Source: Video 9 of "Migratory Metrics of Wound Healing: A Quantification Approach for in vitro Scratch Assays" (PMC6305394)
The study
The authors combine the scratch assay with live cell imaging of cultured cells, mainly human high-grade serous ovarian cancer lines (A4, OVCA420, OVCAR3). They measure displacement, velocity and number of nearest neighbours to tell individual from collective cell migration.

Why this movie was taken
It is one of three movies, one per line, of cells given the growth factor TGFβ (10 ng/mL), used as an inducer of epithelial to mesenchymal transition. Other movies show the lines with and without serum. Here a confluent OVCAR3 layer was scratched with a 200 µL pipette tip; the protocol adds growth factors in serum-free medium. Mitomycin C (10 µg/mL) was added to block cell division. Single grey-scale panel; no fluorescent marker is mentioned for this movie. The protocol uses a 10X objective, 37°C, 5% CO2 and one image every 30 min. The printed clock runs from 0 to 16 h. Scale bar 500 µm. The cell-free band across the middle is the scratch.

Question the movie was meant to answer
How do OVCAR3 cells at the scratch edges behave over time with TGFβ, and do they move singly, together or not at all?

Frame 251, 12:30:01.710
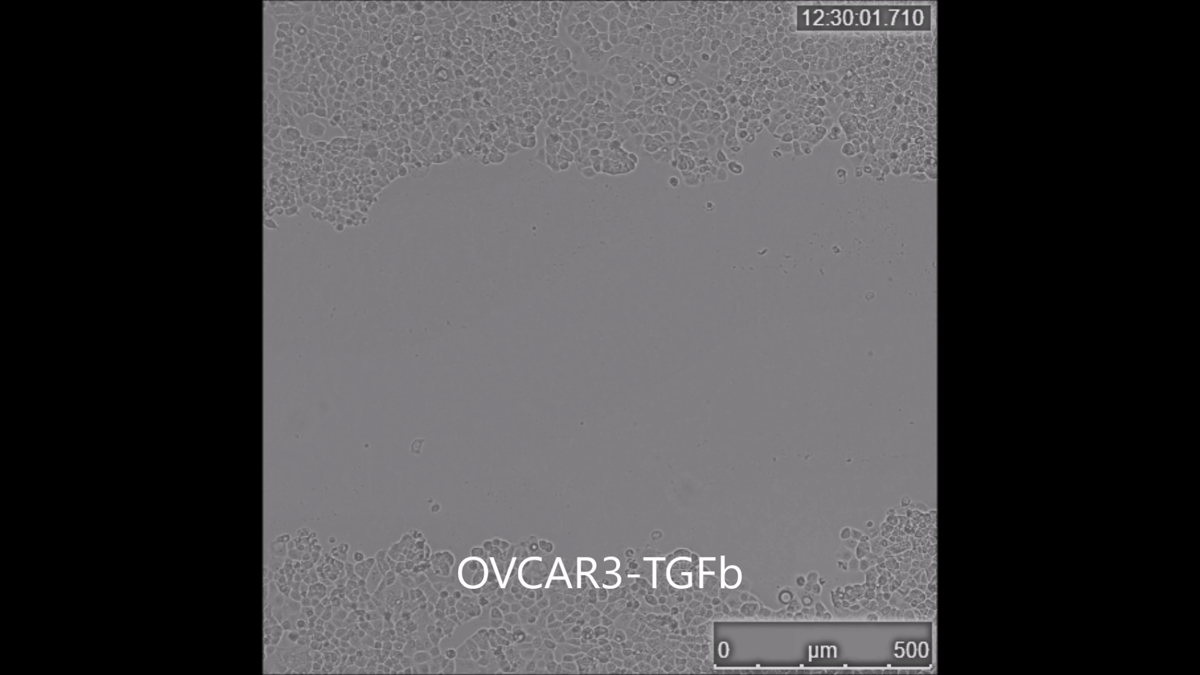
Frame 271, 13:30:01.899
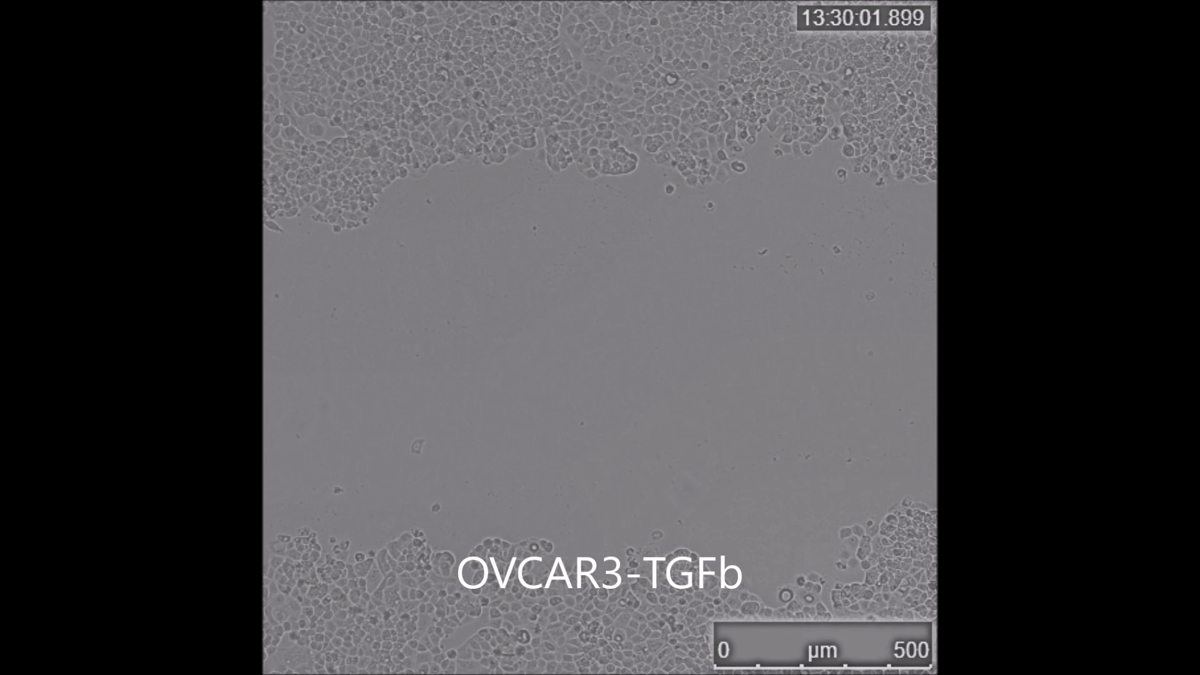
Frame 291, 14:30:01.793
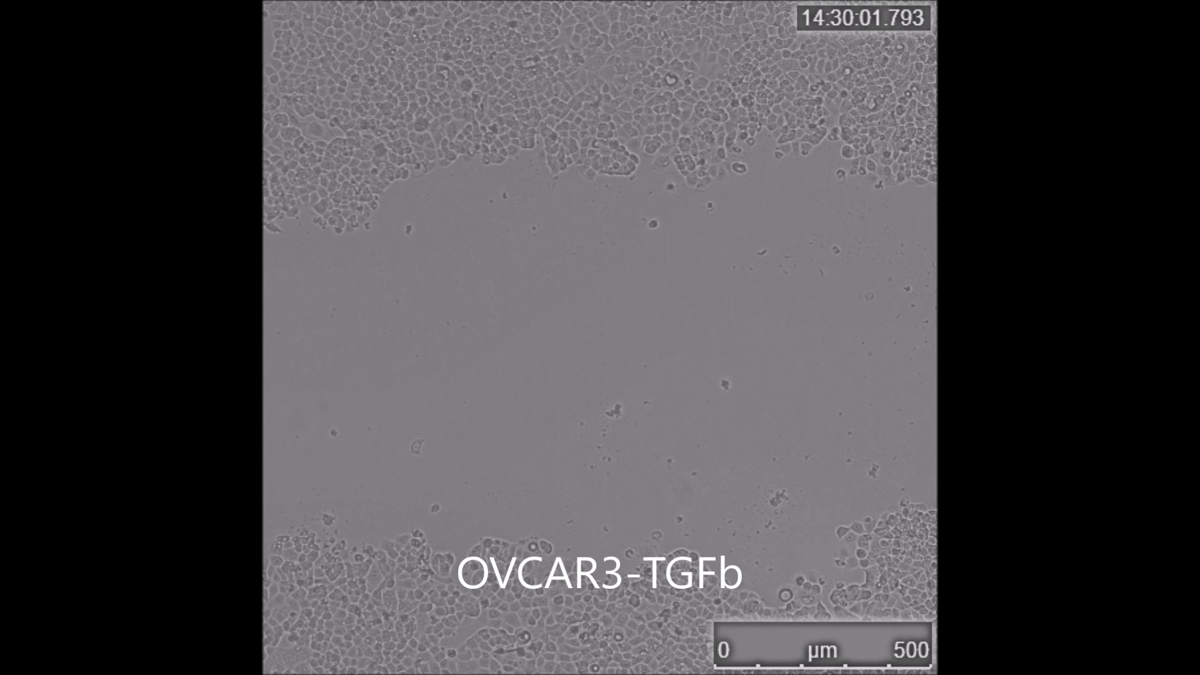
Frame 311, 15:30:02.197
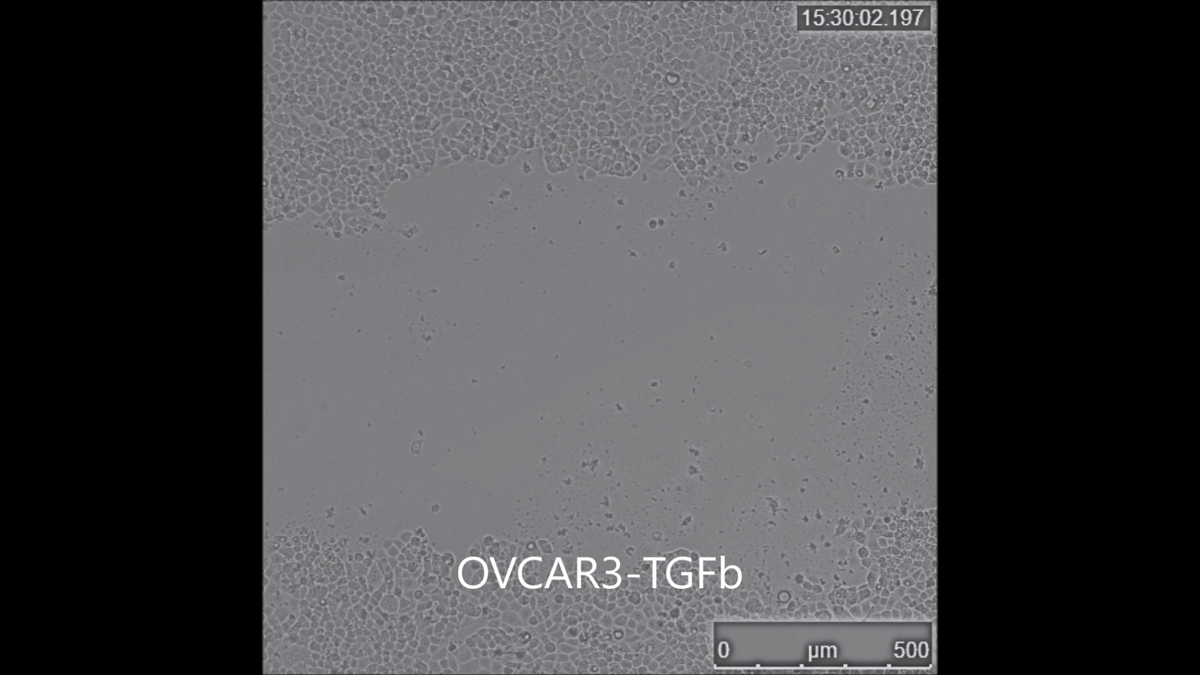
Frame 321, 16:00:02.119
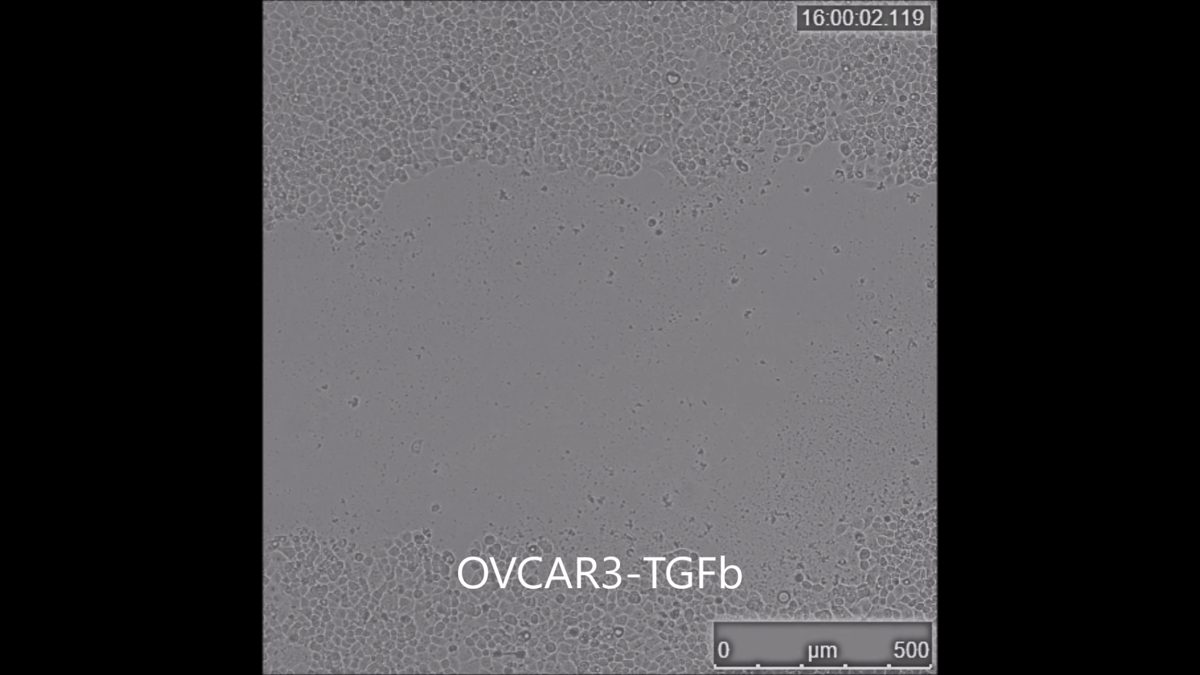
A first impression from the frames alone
Particles multiply steeply across the wound after 14 h. Seen: the bare surface is nearly clean at 13.5 h, carries a few irregular aggregates at 14 h and fine, fairly uniform particles all over at 16 h. In mid-wound the count rises from about 35 to over 200 between 14.5 and 15.5 h. No mass lysis is seen, and the companion OVCAR3 movies show no such rise. Inference: microbial growth is plausible, precipitate or debris possible. Beyond data quality, late sheet behaviour should be treated as possibly affected.

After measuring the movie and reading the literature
Microbes probably overgrow one scratch-wound movie after 14 hours
In the last two hours of one cell-migration movie, tiny loose particles on the bare plastic multiply from 15 to 576, which fits bacteria growing in the dish better than anything the cells are doing, although nobody cultured or stained them.

First, what is missing. Nothing in this movie can prove that the particles are alive: culture, DNA stain, a cell-free well and fast imaging were not done, and at about 2.4 um per pixel and 30 min per image neither shape nor fission can be seen.

The particles themselves are real. The file has 33 distinct images. New dark spots on the bare wound number 1-7 per image through 13.5 h, then 15, 36, 128, 297 and 576 in the next five. Thirty fixed specks keep their contrast, which excludes a focus change. All five fifths of the wound rise by 16 h, the right end most. Only about a fifth of spots stay in place between images, so most are loose.

If growth is exponential, the doubling time is 22-36 min, the range of fast bacteria in warm medium (established knowledge). But five points do not settle the law: a power law fits as well as an exponential. Clustering of small spots is clear at 15 h only, and the front on the right suggests that drift adds to the count.

None of five other movies shows the rise. Only the two other OVCAR3 movies are strong negatives: pasting in this movie's particles lifts their counts from 8 to 265 and from 85 to 335. The A4 TGFb movie is too crowded, and there is no second OVCAR3 TGFb movie.

I put bacterial contamination at about 80%. The listed media contain no antibiotic. Precipitate and settling are the main rivals; microbe-like mineral particles are documented, but spontaneous propagation is reported to take days. Debris is less likely, as the sheet looks intact.

The paper does not mention the particles in the text, figures or supplement examined. Only Fig S3 uses this experiment, placing OVCAR3 with TGFb near OVCAR3 without serum. The sheet creeps slowly for the 14 h before the bloom, so that conclusion need not depend on the late frames, but I did not rerun the authors' analysis. A simple texture outline does take in particles beside the sheet at 16 h and gives a false-looking advance; a direct test by implanting particles was inconclusive because it left out the strip next to the edge.

Contamination caught by time-lapse is already in print, in embryo culture. What remains is a data-quality note on one movie: treat frames after 13.5 h with caution.

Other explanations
1) Mineral or protein precipitate (about 8%). For: medium lies near calcium phosphate saturation and particles can look cell-like (PMC2636888); an accelerating power-law onset is also what nucleation could give (inference). Against: spontaneous propagation is reported as slow (doubling 3 days or more; 3-8 days to appear), though adding ions precipitates faster; 0 of 2 same-line movies show it.
2) Suspended particles settling or drifting in, without growth (about 7%). For: dense right side, sharp front, most spots displaced. Against: all five fifths rise together over 14-16 h after a flat 13.5 h. May add to growth.
3) Cell debris or apoptotic fragments (about 4%). For: serum-free medium, mitomycin and TGFb can kill cells. Against: the upper sheet looks intact at 13.5, 14.5 and 16 h. No death marker exists.
4) Focus, compression or duplicate-frame artefact (under 1%): static specks steady, 33 distinct images.
5) TGFb-specific release by cells (under 1%): not seen in OVCA420 + TGFb (Video 8); A4 + TGFb uninformative.

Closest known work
Nearest, opened: PMC11622401. Massilia timonae found at 19 h in one of six human embryo wells during time-lapse culture, confirmed by culture and MALDI-ToF. Same: contamination noticed by time-lapse in one well. Differs: embryos, identified organism; no growth curve in the passages read.
PMC3360037, opened: deliberate inoculation of Acinetobacter into mammalian medium; most strains do better with HT29 cells present. Same: bacteria can grow in cell-culture medium. Differs: known organisms, no live movie in the passages read.
PMC2636888, opened: microbe-like mineral particles in medium, slow to propagate; the main rival.
PMC10181643, search result only: optical measurement of bacteria mixed with T cells.
What is left as new: only that this particular published movie probably carries an unreported contamination. The phenomenon is textbook knowledge.

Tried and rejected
Exponential against other curves: exponential not favoured over a power law (13.6 against 10.8; five points).
Founder tracing, 9-13 h: the objects are a large rounded cell and unrelated specks.
Clump shedding: clustering significant at 15.0 h only.
Edge inflation: adding only the 16 h wound spots below y=255 to the 13.5 h image moved the edge by just 0.2 px (138.3 to 138.5), because that region lies below most of the edge; removing small spots by grey closing gave an unstable edge. The outline overlay does show particles enclosed next to the sheet, but some real cell movement may be mixed in.
Sheet response by block displacement: 0.2-0.3 px per step, 0.31-0.34 in the last four steps; too small, and confounded by particles over cells.
Fission or swimming: not resolvable.

